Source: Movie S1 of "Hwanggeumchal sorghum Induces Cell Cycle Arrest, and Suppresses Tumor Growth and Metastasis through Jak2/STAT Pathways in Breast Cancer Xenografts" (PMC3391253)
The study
The authors test an extract of Hwanggeumchal sorghum (HSE) on human breast cancer cell lines in culture and on tumours grown from them in nude mice, looking at growth, signalling proteins, cell movement and spread to the lungs.

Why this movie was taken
It is the untreated control for a companion movie of cells given 10 µg/ml HSE. MDA-MB 231 human breast cancer cells were plated on 35 mm dishes in DMEM, and here are filmed without HSE at 37°C. Single panel, phase contrast, no fluorescent marker; brightness reflects optical phase and halo, not a labelled protein. The methods give 1 frame per hour, from 0 h up to 24 h, but this file has only 7 frames and no printed clock, so the real interval and span are unsure. No scale bar is printed.

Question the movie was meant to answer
How do untreated cells look, move and behave towards neighbouring cells over time, as a baseline for comparison with treated cells?

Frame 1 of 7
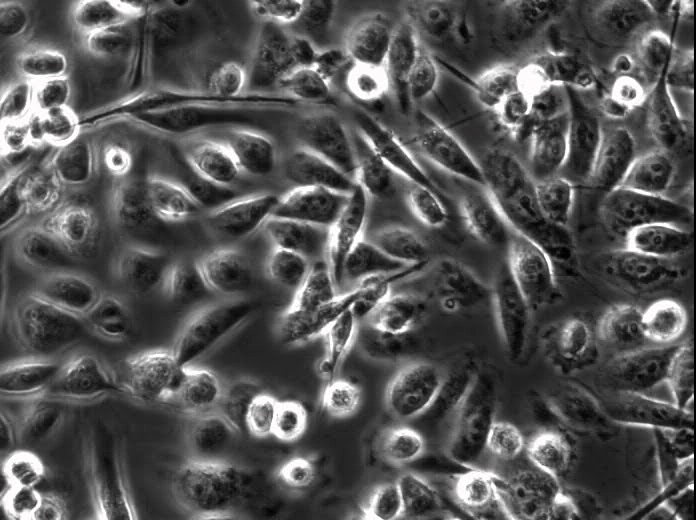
The system is a crowded culture of MDA-MB-231 cells, a triple-negative human breast cancer line that, from other work, is mesenchymal: it has little E-cadherin and abundant vimentin, so cells touch and crawl past one another without sealing into an epithelial sheet. Each cell normally moves by pushing actin forward at one end, gripping the dish through integrins and pulling in its rear with myosin; to divide, it loosens its grip and rounds up. These untreated cells give the baseline of shape, movement, division and contact against which the extract will be judged.

At the start most cells are attached and spread, many with visible nuclei and nucleoli, but their shapes are mixed. Some are broad and flat, while others are spindles with tapered ends or very long, thin processes, as expected of cells that polarise individually. Neighbours overlap and cross in the central cluster, yet gaps remain, which fits weak cell–cell cohesion. Scattered among them are rounded, strongly refractile cells, thick and poorly spread. The close pair below the central cluster could be daughters of a recent division; other round cells may be mitotic, loosely attached or dying. One still frame cannot separate these, nor show which cells are migrating; respreading, splitting or blebbing in later frames would.

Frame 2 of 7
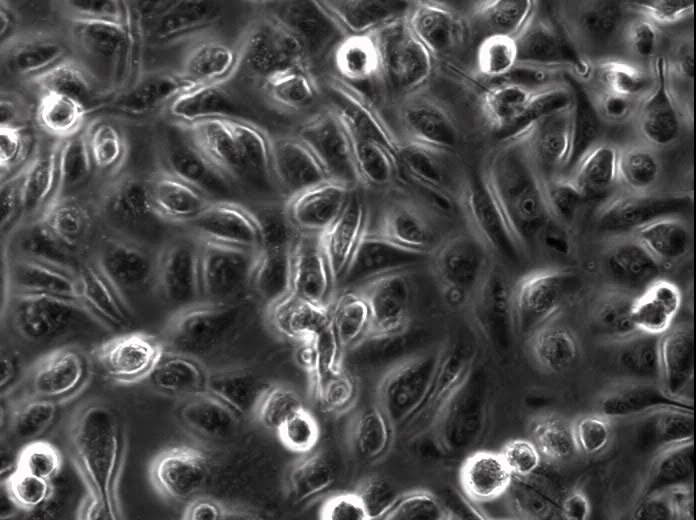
The cells are remodelling their adhesions and shapes individually while the culture stays crowded, and one is probably dividing. At the right edge a single large, round, refractile cell has become a two-lobed one in the same place, with one lobe smaller; this fits cytokinesis, in which an actomyosin ring pinches a rounded cell in two, though two touching cells could look alike.

Several very long processes have shortened or gone: the teardrop cell at the upper right keeps its body in nearly the same place but has a much shorter tail, as expected if myosin contraction pulls in an extension once its adhesions let go. The spindle left of the central cluster is probably the cell that now lies broad and flat, suggesting renewed actin-driven spreading.

Rounding appears reversible for some cells. In the close pair below the cluster, one partner is probably the now flatter, less refractile cell beside a still-round one, which fits post-mitotic respreading without proving division. The refractile clumps at the upper left and upper right have thinned, through respreading, movement or detachment. The long gap between frames makes many identities uncertain, and a focus shift may exaggerate the flattening.

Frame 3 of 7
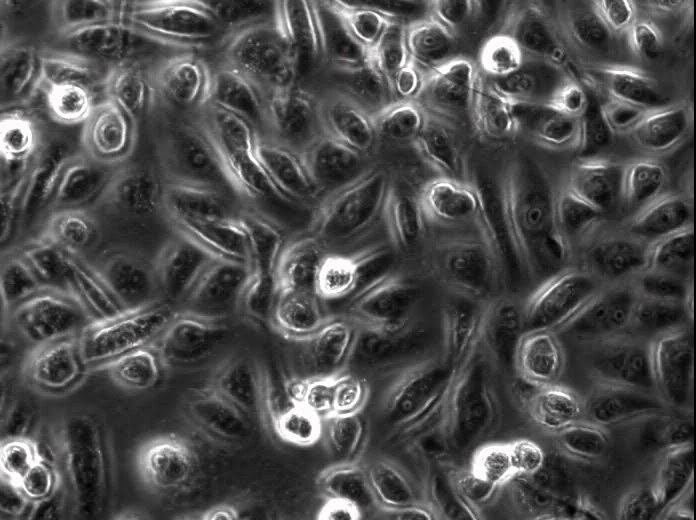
A probable division is completed at the right edge: the two-lobed refractile cell is gone, and two flat cell bodies now lie side by side in its place. They are probably daughters that have re-formed their adhesions and spread, although the sequence is judged from single frames.

The cells otherwise keep rearranging as individuals, and the central cluster proves temporary: its stacked, crossing cells have largely separated into distinct spindles and ovals with gaps between them. This fits weak cell–cell adhesion, with each cell pulling on the dish more than on its neighbours. The teardrop cell at the upper right is probably the one now broad and tailless, suggesting that its rear retraction was followed by spreading.

A strongly refractile cell appears within the former cluster, where cells had been spread, consistent with mitotic entry, although no chromosome plate is clear. The round cell at the upper centre has gone. In contrast, round cells remain at the upper-left edge, lower left, lower right and below the cluster. If these are the same cells and the interval is hours, ordinary mitosis becomes less likely for them, and the small refractile bodies beside the last could be fragments or blebs. This weakens the earlier post-mitotic reading of that pair.

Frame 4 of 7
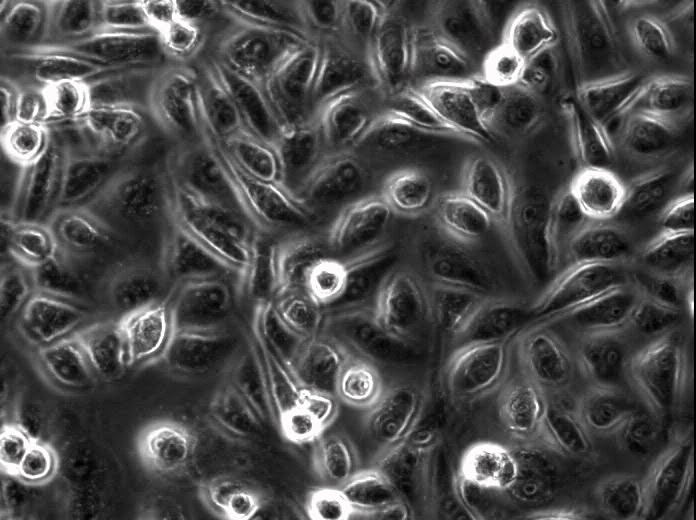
A second probable division follows the one at the right edge: the two-lobed cell right of centre, only mildly refractile before, is replaced by two similar oval cells lying side by side. They are probably daughters that finished cytokinesis and are re-forming adhesions, although two round neighbours respreading would look alike. To their right, a large, smooth, refractile cell has appeared where cells were spread, probably entering mitosis.

The round cell in the former cluster fits mitosis less well than it did when it appeared. If it is the same cell, it has stayed round and produced no visible daughters, so detachment or death is also possible. Round cells at the upper-left edge, lower left, below the cluster and at the lower right persist too, suggesting stalled, loosely attached or dying cells even without extract.

Spread cells keep polarising: at the upper centre one becomes a broad wedge with a tapered tip, while at the right another draws out a long tail along its neighbours. These contacts still do not knit the culture into a continuous sheet.

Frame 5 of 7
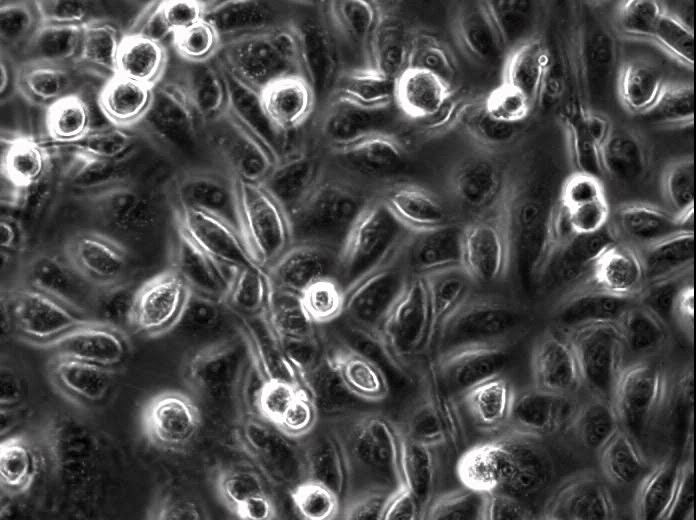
The culture is probably dividing actively: the large, smooth round cell right of centre has been replaced by two smaller, equally refractile cells pressed together. This fits cytokinesis before the daughters re-adhere, and supports the earlier reading of mitotic entry. The two presumed daughters from the last frame no longer lie pressed side by side; one has probably flattened or moved off, so those siblings apparently parted, though their identities are unsure.

Several large, smooth, round cells now occupy the upper field where cells had been spread: two touching at the upper left and two at the upper centre, one of these near the former wedge and perhaps that cell after losing its polarity. They are probably entering mitosis, though temporary detachment would look similar.

Below the central cluster, an isolated round cell has probably flattened into an oval with a short tail, so rounding can be reversed even late. Beside it, a larger round cell now touches a smaller one, with a bleb-like body between them; either the flatter partner there has rounded again or the neighbouring spindle has pulled up. The compact round cell in the former cluster has shrunk and is still undivided, so stalling or death is likelier there.

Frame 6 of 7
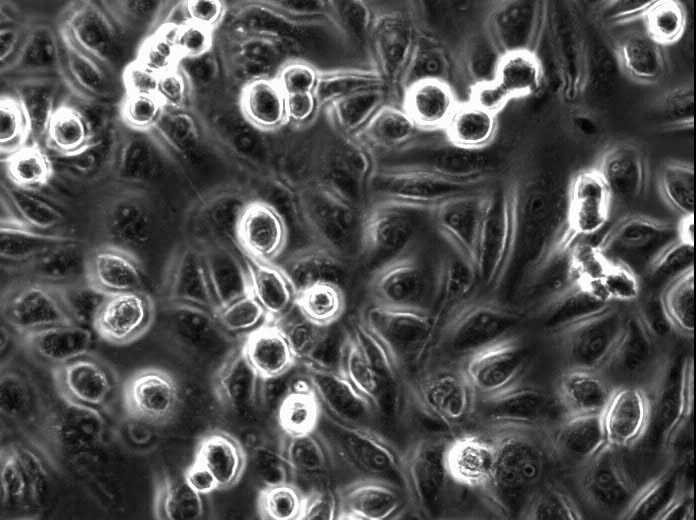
Several rounded cells have probably divided at once in the upper field. In the upper-left chain the two large, smooth cells have given way to about four smaller ones, each roughly 0.6 times their diameter, as expected if both completed cytokinesis and their daughters stayed round and touching. At the upper centre a similar small pair now sits where one large round cell was, beside another thick oval. Rounding and clumping of loosely attached cells could look alike, since in other cells loss of adhesion and mitosis round the cell in similar ways [PMC10165398]. The large round cell next to the former wedge stays undivided.

To the right, a compact refractile cell has become an irregular, lobed mass. This could be apoptotic blebbing or a division in progress, because blebs also form during cytokinesis and spreading [PMC6391022]. Just above it, the presumed daughters remain pressed together and have not flattened.

In the former central cluster, a once-spread cell has probably contracted into a thick oval while keeping a tail to its neighbour, so it appears still anchored. Below it, the blebbed pair has probably separated, one member keeping a small bleb-like body. Most other cells stay flat or spindle-shaped and rearranged, so rounding happens cell by cell.

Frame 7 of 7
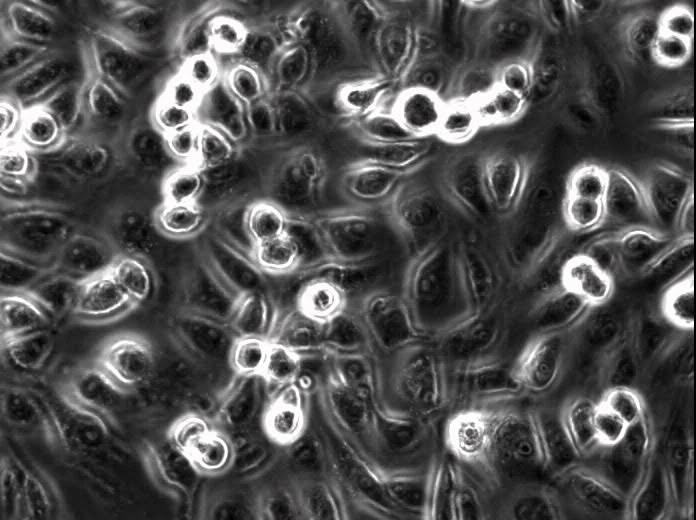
Division probably continues across the culture: several single thick cells have given way to close pairs. In the former central cluster, the tailed oval is replaced by two touching cells, and the round cell below it by another pair; similar changes occur at the lower right and upper right edge. This fits mitotic rounding followed by cytokinesis, with daughters not yet respread, although neighbours meeting could look alike.

The irregular lobed body at the right is probably the one now smooth and two-lobed, which favours cytokinesis over apoptotic break-up, though it does not exclude death. The presumed daughters above it are more distinctly two cells, supporting division.

In the upper left, the refractile chain has lengthened, perhaps as new daughters stay in contact, while the group at the upper centre has respread or dispersed. Several round cells persist undivided: a compact one in the former cluster, a granular one at the lower right, at least one at the upper-left edge and a large one at the head of the upper-right chain, so stalling, loose attachment or death remains possible. The hazy round cell at the lower left looks partly flattened. The baseline is therefore a crowded, motile, probably proliferating culture without an epithelial sheet.

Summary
The culture behaves as a crowd of individually adhering, polarising cells. Actin-driven spreading and myosin-driven retraction probably underlie their shape changes, though neither protein is labelled. At one frame per hour the movie spans 6 h; if it covers the full 24 h, frames are about 4 h apart.

In frames 1–3, long processes shortened and a central cluster of crossing cells separated into spindles and ovals. Over the same frames a round cell at the right edge became two-lobed and then two flat neighbouring bodies, the most complete division sequence. In frames 3–4, another two-lobed cell gave way to two ovals. A large round cell that appeared at the right in frame 4 was a close pair by frame 5, clearly two cells by frame 7. In frames 5–6, two large round cells at the upper left were replaced by about four smaller ones, and in frames 6–7 four more single thick cells gave way to pairs. The strongly refractile area roughly doubled from frame 2 to frames 6–7. Much of this fits mitosis and delayed respreading, but partial detachment could contribute. Several cells stayed round and apparently undivided over many frames, so stalling or death is possible. Most cells remained spread throughout.

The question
Untreated cells are mostly attached, with mixed flat, oval and spindle shapes. They change shape and rearrange as individuals, and touch, cross and part without forming a cohesive sheet. Many probably round up and divide, from the start and increasingly in frames 5–7, and some rounding reverses.

The movie answers the question partly. Shape and loose contact are clear. Movement is visible as rearrangement: neighbouring regions shift by different amounts and directions, so it is not just drift of the dish. In the companion HSE movie, after its first interval, successive frames stay much more alike (correlation 0.63–0.79, against 0.24–0.40 here), but one field each and an unsure interval do not make this a measure of the extract's effect. The gaps between frames prevent reliable tracking, so speed, persistence and contact responses cannot be measured. Division and death rates are also unsure. Any comparison must allow for rounding and possible death that occur without HSE.

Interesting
First, rounded cells accumulate late, most steeply between frames 5 and 6. This could mean partly synchronous division after plating, or weaker adhesion from crowding or from stress during filming. I am confident of the increase in this field, not its cause; the halving of large round cells into smaller pairs favours division. Phospho-histone H3 and viability staining, with an unfilmed control dish, would separate these.

Second, the presumed daughters at the right stay thick and pressed together from frame 5 to frame 7, whereas those at the right edge had flattened by the frame after the two-lobed stage. The late pair may re-form adhesions slowly or remain joined by a bridge. I am moderately sure they are daughters and unsure of the delay. Imaging every few minutes with labelled histone, tubulin and paxillin would show separation and adhesion recovery.

Third, several round cells seem to persist: one at the upper-left edge and a granular one at the lower right from about frame 2, a compact one in the former cluster from frame 3, which shrank between frames 4 and 5, and a large one at the upper centre from frame 5. They could be arrested in mitosis, loosely attached, dying, or dead but still attached. Their identity is fairly likely, their state unknown. Live DNA dye, annexin V and a caspase reporter would distinguish these.

